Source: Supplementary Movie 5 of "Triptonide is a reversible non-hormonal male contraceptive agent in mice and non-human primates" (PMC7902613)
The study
The authors give adult male mice and cynomolgus monkeys (Macaca fascicularis) a daily oral dose of triptonide, purified from the herb Tripterygium wilfordii, or vehicle alone, and examine sperm number, shape and movement, the testis, hormones and fertility.

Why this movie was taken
It is the untreated reference for the monkey tests. It shows ejaculated sperm from control adult males that received vehicle only for 5 weeks; a companion movie shows sperm from treated males at the same time. Semen was collected by rectal-probe electrical stimulation under ketamine, kept at 37 °C for 30 min and, for analysis, diluted in sperm medium and placed in a counting chamber. Single panel, 720 by 480 pixels. The view is green with darker sperm; no fluorescent marker is mentioned, and the green is probably only the illumination or display. No clock or scale bar is visible; frame interval, magnification and scale are not given. About half of the 759 frames are duplicates.

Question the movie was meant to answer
What do ejaculated sperm from vehicle-treated monkeys look like, and how, if at all, do they move?

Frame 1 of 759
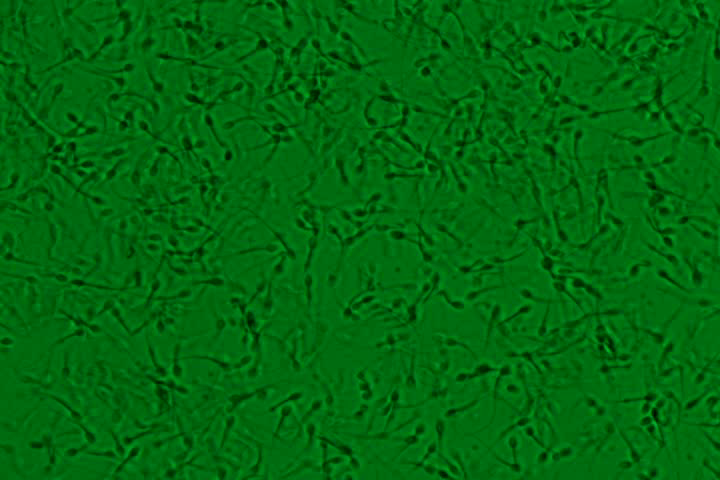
These are ejaculated sperm from adult cynomolgus males given vehicle alone for five weeks, so they show what an undisturbed testis and epididymis deliver. Each cell is stripped down for transport: a compact head carries condensed paternal DNA under an acrosome, a midpiece wrapped in mitochondria follows, and a long flagellum drives it. In mammalian sperm generally, dynein motors burn ATP to slide the axoneme's microtubule doublets, and their alternating activity sends bends down the tail and pushes the cell forward. That beat depends on a tail built correctly in the testis and matured in the epididymis, steps a male contraceptive could disrupt. The movie therefore sets the baseline for form and swimming against which treated sperm are judged.

The ejaculate is rich in sperm, with hundreds of cells crowding the unstained field. Where single cells can be resolved, most have a smooth oval head and one slender tail, extended straight or in a gentle arc, as expected of well-formed sperm. A few tails look curled, and some cells meet in knots, which could be clumping or simply overlap at this density. Curved tails are compatible with beating, but one frame cannot show movement, and the midpiece and acrosome are too fine to assess here.

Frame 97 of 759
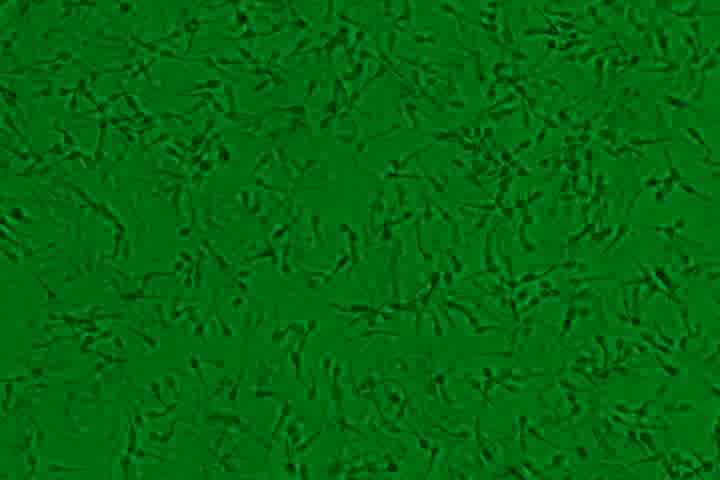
Most sperm are motile: the crowd has rearranged so thoroughly that nearly every head and tail from the first view has been replaced, and heads still point in every direction. About twenty heads scattered across the field are exceptions. They keep exactly the same places from the first view to this one, roughly one in twenty of the cells in sight, several with a straight tail that also holds its direction. Passive flow or a shifted stage would not replace the crowd around these fixed cells, so self-propulsion is the likely cause. Underneath, dynein is probably bending the axonemes, fuelled by ATP from glycolysis along the tail and from midpiece mitochondria.

The still cells are probably stuck to the glass, dead or both; ejaculated mouse sperm, for example, often stick to slides at first (PMC4440731). Most knots seen earlier are gone, which favours passing overlap over firm clumping. The softer outlines come partly from video compression and do not mean damage. Individual paths, beat shape and speed cannot be read at this spacing, so progressive swimming is likely but not measured.

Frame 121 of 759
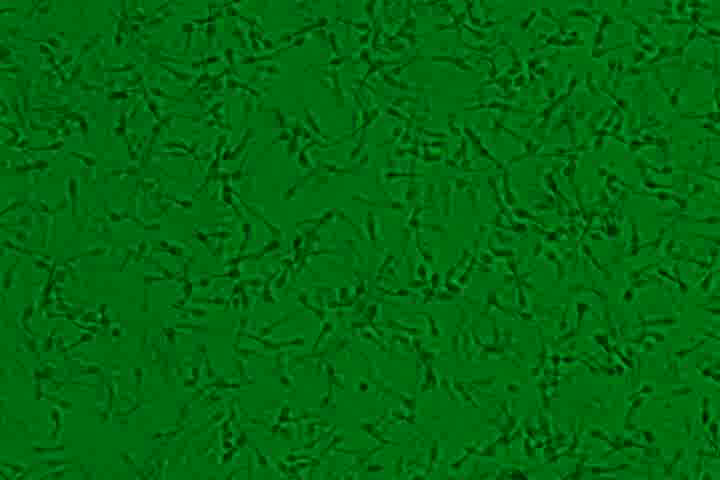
The sperm keep swimming: nearly the whole crowd has rearranged again within 24 frames, about a dozen distinct images. From one distinct image to the next most heads already leave their places, and the turnover is continuous, without a switch of scene. It remains uneven: the scattered fixed heads stay where they were while their neighbours are replaced, including one toward the edge whose slanted tail also holds its direction. Flow past stuck cells could not scatter the others in every direction, so flagella driving individual cells fit best.

One loose group of sperm also holds roughly its position through most of the interval before opening into a more spread-out, radiating cluster. I earlier favoured passing overlap alone, but some brief sticking or tail entanglement now seems likely. Sustained swimming implies a continuing ATP supply to axonemal dynein. The tail beat is still too fast and fine to follow here, so speed remains unmeasured.

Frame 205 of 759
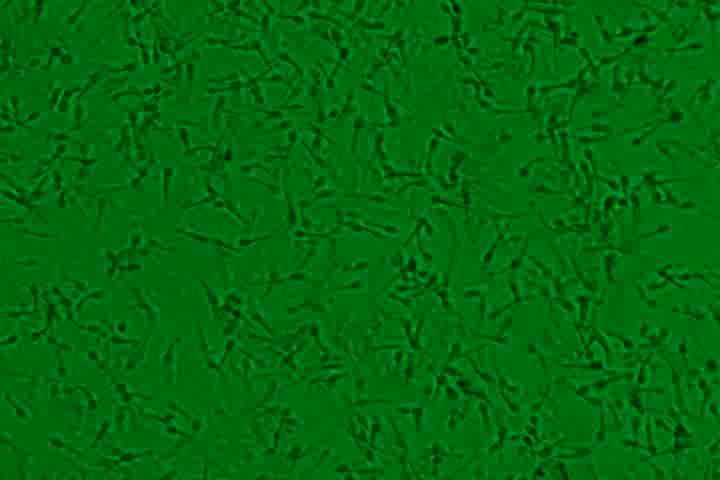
The sperm keep swimming with no sign of tiring: across these 84 frames the crowd is rearranged at every step I can compare, and the turnover is about as complete late as early. At this scale water's viscosity stops a sperm almost the instant its tail stops, so cells cannot coast. Repeated displacement therefore means flagella that go on beating, probably with dynein continuously supplied with ATP.

Sperm stay about equally dense and their heads share no common direction, so cells entering and leaving the view roughly balance, as expected of independent swimmers rather than a current. Where cells are sharp again, many show an oval head and a straight or gently arced tail; the blurrier views between are largely compression.

The radiating cluster from the previous view has dispersed, so any sticking was temporary. Crossing cells recur nearby, but I cannot tell whether they are the same sperm. Beat shape, speed and motile fraction remain unresolved.

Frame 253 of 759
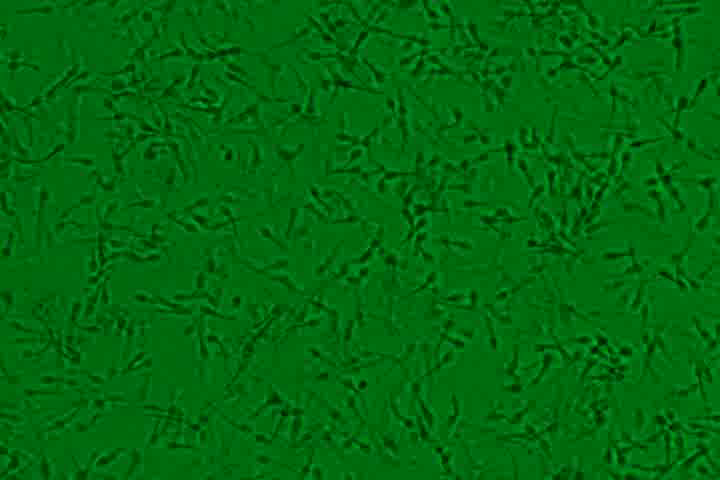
The sperm keep swimming at the same apparent pace: the crowd is rearranged at every step of this interval, so the flagella are probably still well supplied with ATP. Density and the mix of headings hold, again without the common drift a current would produce.

What stands out is local order. On one side of the field, a loose group seen late in the interval gives way to a fan of sperm lying at similar angles and converging at one end, while several heads gather close together below it. Crowded, elongated swimmers can align briefly by bumping or through the flow their tails create, and tails may also catch on one another; chance overlap in a dense sample could look the same. The fan appears only at the end, so I cannot tell whether its members are attached or swimming together. Most of the crowd remains disordered, which argues against widespread clumping.

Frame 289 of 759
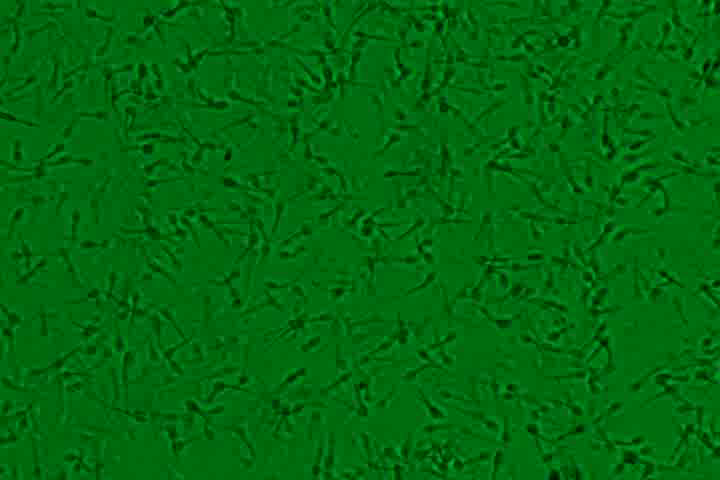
The ejaculate shows two kinds of behaviour: most sperm keep swimming, while a scattered minority stays put. Near the middle, three sperm heads lie in a short column and none of them shifts through the interval. The upper and lower ones trail their tails the same way, while the middle one looks tightly hooked, either by a bent tail or by a second cell lying on it. A compact dark body, perhaps a sperm head seen end-on or a round cell, also holds its spot, as do about twenty other heads across the field. Cells stuck this firmly show that the field was fixed, so the turnover around them comes from beating flagella. Normal semen generally includes some immotile, bent or stuck cells, and mouse sperm can also tether loosely to a chamber by the head and later let go (PMC4354980).

The fan is still partly recognisable early on, then opens and breaks up. Its sperm were therefore not durably bound, and brief alignment or weak tail entanglement explains it better than agglutination. Crowding and mixed headings persist, with no visible loss of motility.

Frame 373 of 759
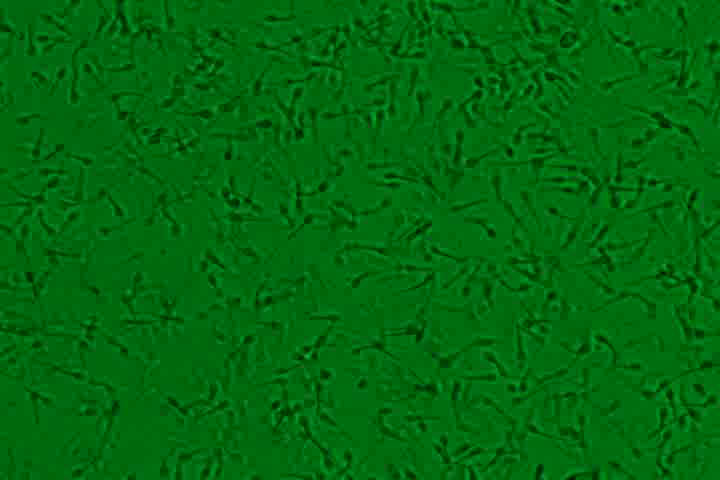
The sperm go on swimming with no visible decline. The crowd is replaced at every step across these 84 frames, while the fixed minority keeps its places. The compact dark body noted earlier is still there. The three heads near the middle also remain: the hooked look of the central one gives way late in the interval to a straight tail, so either its tail has straightened or a cell lying on it has left, but its head has not moved. A rounded, ring-like body near the upper edge recurs at one spot; in several views it resolves into two dark ovals side by side, so it is more likely two neighbouring sperm heads than a single round cell. These fixed cells again tie the turnover to beating flagella, probably still supplied with ATP.

At the end, several sperm lie nearly parallel on one side, with another tight group above them. Neither persists from the previous view, so brief crowding or flow-driven alignment fits better than lasting agglutination, though compression may exaggerate the parallel lines. Elsewhere headings remain mixed, and many cells show oval heads and straight or gently arced tails.

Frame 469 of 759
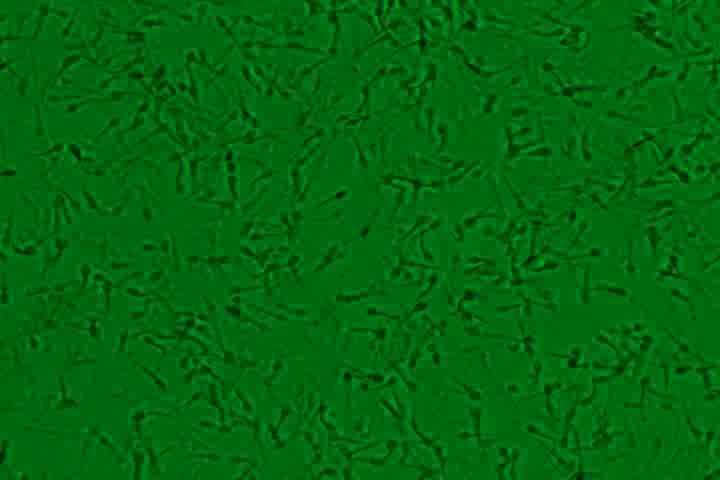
Most sperm keep swimming, while one sperm near the edge of the field stays attached as others crowd over it. Its dark head sits at the same spot at every step and has done so since the first view. The outline there changes from clump to slanted streak, cross and compact star, mainly because a second cell lies across it for much of the interval and passing sperm overlap them both. Its own tail keeps nearly one direction and drifts only slowly. In other work, human sperm tethered by the head with an active tail revolve around the anchor (PMC5680276); this cell does not revolve, so its tail is probably weak, idle or itself stuck, though a fast small beat would be missed here.

The parallel sperm disperse early. A separate tight group then forms nearby, loosens into streaks and is gone by the end, again favouring brief contact or chance crowding over agglutination. Density and mixed headings hold, so motility shows no visible decline, probably because dynein is still supplied with ATP. Individual swimming speed and beat shape remain unresolved.

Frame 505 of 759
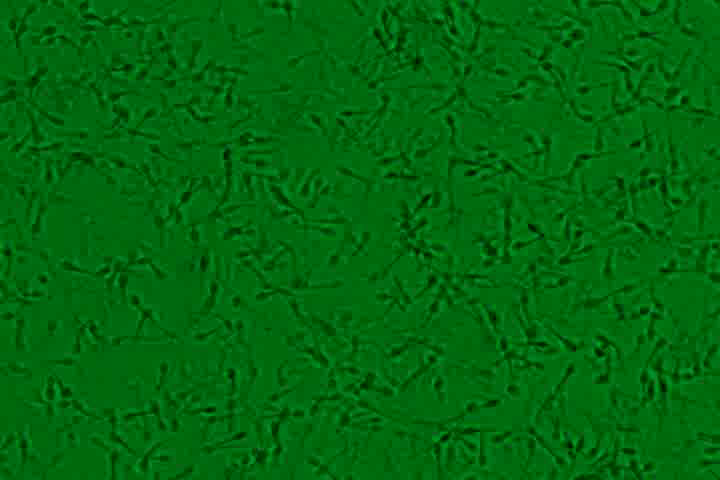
Most sperm keep swimming, but one slow cell can now be followed on its own. In a clearer patch among the crowd, a sperm keeps its head and trailing tail pointing the same way for most of the interval. Early on it slips sideways by about one and a half head lengths, then stays almost in place. A sperm pushing itself moves along its own axis, so sideways slip suggests a weakly beating or immotile cell nudged by fluid its neighbours stir. A gentle local drift is therefore possible, but far too small to explain the turnover elsewhere.

The paired heads near the upper edge and a small round body beside the slow sperm do not move, so they are probably stuck to the glass. Two radiating groups stand near the middle at the end. The heads long fixed there lie within them, so stuck sperm with swimmers crossing over or briefly catching on them could produce both. The motile majority shows no visible decline.

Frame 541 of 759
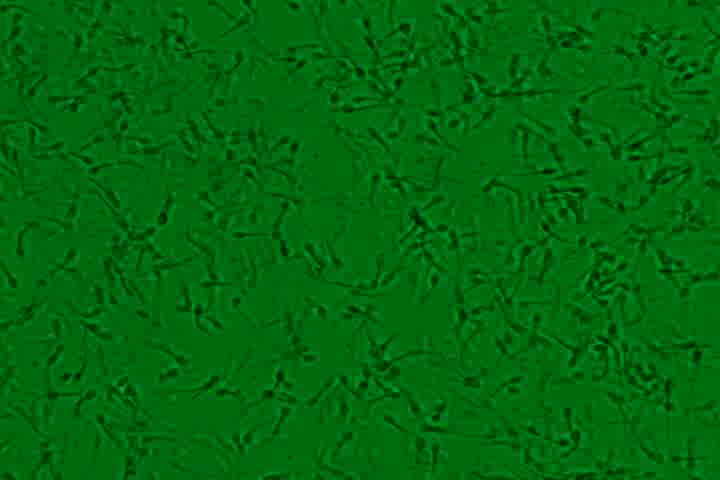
Most sperm keep swimming, while the small group near the middle is built around sperm that are held in place. Of the two radiating groups in the last view, the upper keeps a dark core at the same spot at each step, and that core is one head that has been stuck there since well before. The lower has thinned, but the two fixed heads there have not left; only the sperm crossing them have. The upper group's outline shifts between compact and spread as other sperm arrive, some remaining beside the core for several steps. Swimmers probably bump into the stuck cell and catch on it or pass over it. Attachment at this spot is therefore long-lived, although a single anchored cluster is not widespread agglutination.

The small round body and the paired heads near the upper edge also remain, confirming a fixed field. Around them the crowd turns over as thoroughly as before, so the flagella are probably still powered. A tight parallel group appears on one side only at the end, and compression may exaggerate its order.

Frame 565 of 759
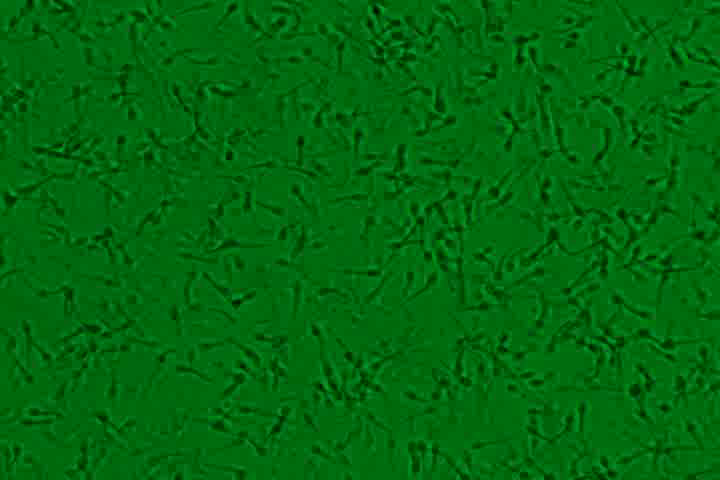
Most sperm keep swimming, and the heads near the middle are still held in place. The upper group's dark core does not move through the whole interval while its outline opens, crosses and closes, and at the end more sperm crowd beside it; the extra cells may be newly caught or only passing. The two fixed heads below it stay as well. On the crowded side, another body looks now forked, now straight: it is the sperm long fixed near the edge, whose tail keeps one direction while other cells lie across its head, so the forking is probably overlap and not a swinging tail.

The tight parallel group there loses its order early, becomes a crossing tangle, then thins into separate cells, so its alignment was brief. A fan of sperm appears lower down only at the end, too late to judge attachment. The small round body remains, now beside a sperm. Turnover elsewhere is undiminished, implying that flagella are still powered; the soft outlines midway are compression, not weakening.

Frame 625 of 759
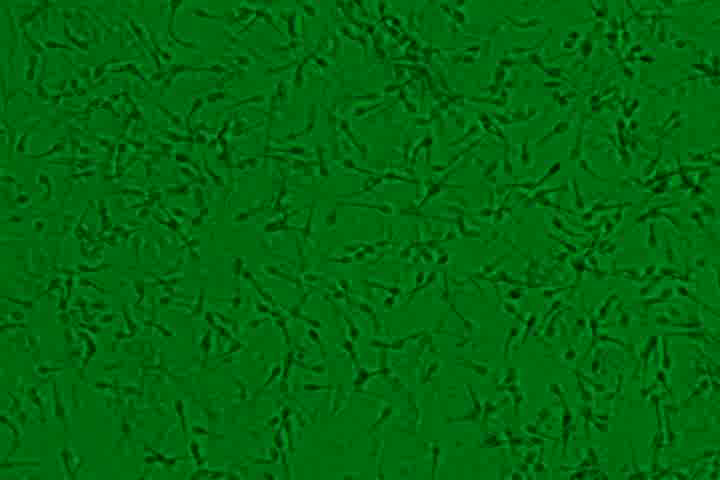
The sperm keep swimming without visible slowing, while one long-stuck cell is lost from its place. The crowd is replaced at every step across these 60 frames, as expected if most flagella are still beating on a continuing ATP supply. The head at the core of the upper middle group disappears from its spot early in the interval, and the group with it. It had been held for some 400 frames, so this attachment was long but probably reversible; mouse sperm tethered by the head can likewise let go (PMC4354980). The two fixed heads below it stay, half hidden by passing sperm, and the sperm near the edge of the crowded side also keeps its head and level tail in place.

The lower fan loosens, another group gathers nearby, and only a small crossing remains. A dense group recurs near the upper edge with changing outline, perhaps sperm caught on a fixed body. Density and mixed headings hold, and the sharper cells still show oval heads and single straight or gently arced tails. Individual speed and beat remain unmeasured.

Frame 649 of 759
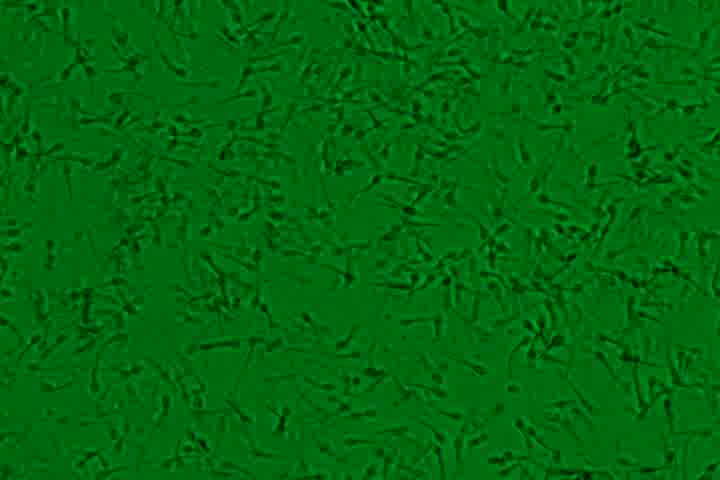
Most sperm keep swimming: nearly the whole crowd is replaced again and headings stay mixed, so the flagella are probably still powered. A slower minority stands out on the crowded side. One sperm there keeps its head and trailing tail almost in place early in the interval while its neighbours change, then is lost. It was probably beating weakly or briefly stuck.

Nearby, a knot of sperm loosens into a slanting row that shifts slightly but remains recognisable late in the interval, although its members may be exchanging. Below it, a crossing group recurs at nearly one spot from midway onward, changing from a cross to a splayed star as other cells pass. A few heads may be caught there while live tails swing, but successive crossings could mimic this. A small dark body below the group hardly moves in the second half, so the group's changes are not a field shift. Contact remains local, without widespread agglutination.

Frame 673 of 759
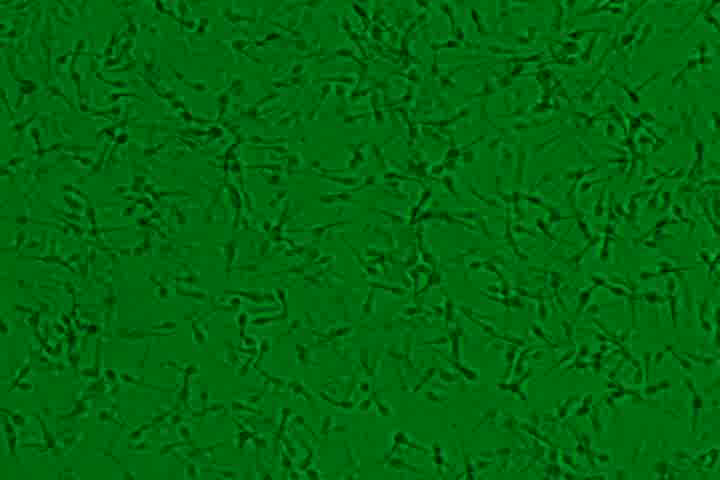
Most sperm keep swimming, and the clearest exceptions are again local. The surrounding crowd turns over throughout with mixed headings, so flagella are probably still powered. On the crowded side, a group toward the edge stays within a narrow area while its outline changes from a compact knot to upright, nearly parallel cells, then a tangle, and finally a radiating star. At its heart is a sperm head that has held this spot since the start of the movie. Its tail, long steady, has lately been turning slowly about the head, which suggests a loosening hold, a weak beat or pushing by neighbours. The other members probably join or pass over it and cannot be tracked individually.

Below it, two sperm keep head and tail in nearly the same place and orientation through the interval as their neighbours change. They are probably immotile, weakly beating or stuck to the glass. The slanting row loosens early, and the lower crossing group is no longer recognisable at the end, which weakens my suggestion that heads were caught there. Contacts thus differ in duration, without spreading into general agglutination.

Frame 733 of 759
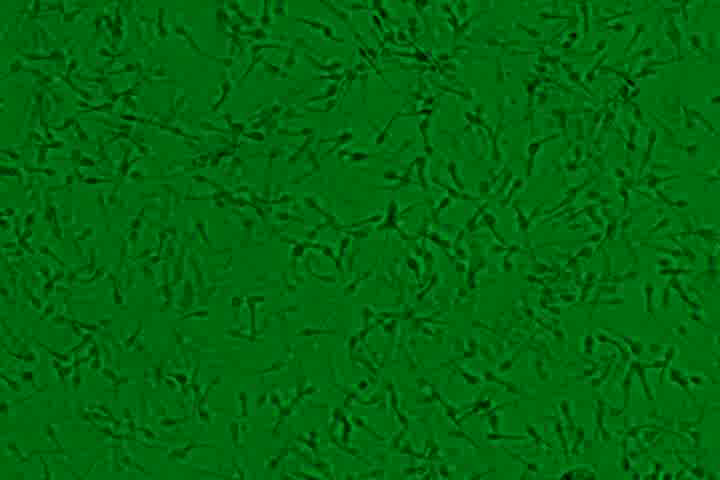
Most sperm keep swimming as the recording nears its end, with no sign of flagging: the crowd is replaced at every step and headings stay mixed, so dynein in most tails is probably still supplied with ATP. A small dark body below the middle keeps its spot throughout, so the field has not shifted and the turnover belongs to the sperm. Late in the interval a sperm comes to rest beside that body, so a swimmer can be caught as well as pass.

The radiating star on the crowded side loses most of its members, which were therefore passing or briefly caught, but a head probably remains at its core, shifted by about a head length. Its hold may be loosening. The two fixed sperm below it still keep head and tail in place. Nearby, a dense group gathers, stays in one area through the first half with changing outline, then thins into separate cells. Where cells are sharp at the end, many again show a smooth oval head and a single straight or arced tail, so the well-formed, motile baseline holds, though individual speed remains unmeasured.

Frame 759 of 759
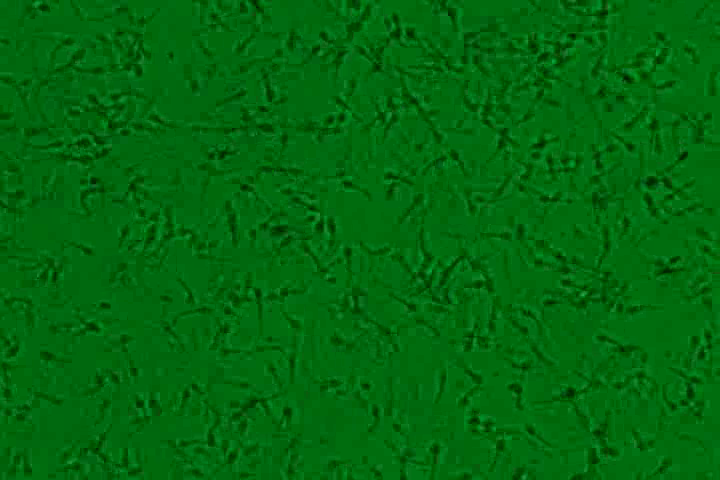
Most sperm are still swimming when the recording ends: the crowd is replaced at every step and headings stay mixed, so dynein is probably still supplied with ATP.

The stationary minority is still clear. Below the middle, beside the fixed dark body, an upright sperm keeps its place for most of the interval, and a second lies across its head to form a T until about halfway, then leaves. The upright cell settled there only shortly before, so it was probably a swimmer that became caught. Toward the lower edge, another sperm keeps its head and level tail nearly fixed for most of the interval and is probably immotile or stuck to the glass.

Late on, a nearly parallel group gathers near the middle and loosens by the end, while a row of sperm lines up on the opposite side. Both could be crowding or brief contact, and compression may exaggerate their order.

Over the whole movie, vehicle-treated males deliver abundant sperm, many with oval heads and single extended tails. Most keep moving without widespread clumping, while about twenty heads, roughly one in twenty, never leave their places. Speed and beat shape remain unmeasured.

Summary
Sperm carry condensed DNA in a compact head and are driven by a long flagellum. In mammalian sperm generally, dynein uses ATP to slide the tail's microtubules, producing bends that push the cell forward. Frame 1 shows a dense ejaculate in which many sperm have oval heads and single straight or arced tails. Most cells are motile: heads leave their places within one or two distinct images, the crowd has turned over almost completely within 24 frames, and this continues to frame 759 with steady density, mixed headings, no common drift and no visible decline. ATP supply and dynein activity are inferred. Against this turnover, about twenty heads, roughly one in twenty, keep the same places from frame 1 to 759. Many have a tail whose direction holds or turns only slowly. They show that the field was fixed and that beating flagella explain the turnover. Other contacts are shorter: one sperm near the middle was held for some 400 frames and was gone by 625, one settled at about frame 720, and the fan at frame 253 broke up by 289. Several apparent clusters, such as the middle groups at 505–565 and the star at 673, were stuck sperm with swimmers crossing them.

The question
The movie answers it largely. It shows abundant sperm, many with an oval head and one extended tail (frames 1, 205, 373, 625 and 733). It gives strong evidence that most of the crowd is motile, because sperm are replaced around fixed heads throughout. A small stationary minority, about 5% of heads, lasts the whole recording; others stop for part of it, so this is not a true immotile fraction. The vehicle movie at 8 weeks shows a similar pattern. Forward swimming is likely, but individual tracks, speed and beat shape cannot be measured without scale or timing and at this density and compression. Midpiece and acrosome are unresolved, so normal form is only a coarse judgement. This control alone says nothing about triptonide's effect.

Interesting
1. Swimmers gather around stuck sperm, as near the middle at 505–565 and at the star of frame 673. This could be chance crossing, collision or reversible catching; mouse sperm do attach loosely to glass and to one another (PMC4354980). I am fairly sure that stuck heads lie in these groups, but unsure that swimmers bind them. Fast imaging at several dilutions, compared with randomised positions, would separate interaction from chance overlap.

2. The permanently fixed sperm mostly do not revolve about their heads, unlike head-tethered human sperm with an active beat (PMC5680276). This hints that many are dead, weakly beating or stuck along the tail too, while a few pivot slowly. Confidence is moderate, since a fast small beat would be missed. Viability dye, non-stick chambers and high-speed tail imaging would distinguish these states.

3. A few fixed bodies show no clear tail, such as the small round body beside the slow sperm at 505. They could be sperm heads with tails out of view, detached heads, round germ cells or debris. The ring-like body near the upper edge is better read as two heads side by side. Confidence in the tailless ones is low, though they are about as large as sperm heads. DNA, acrosome and leukocyte staining would identify them.

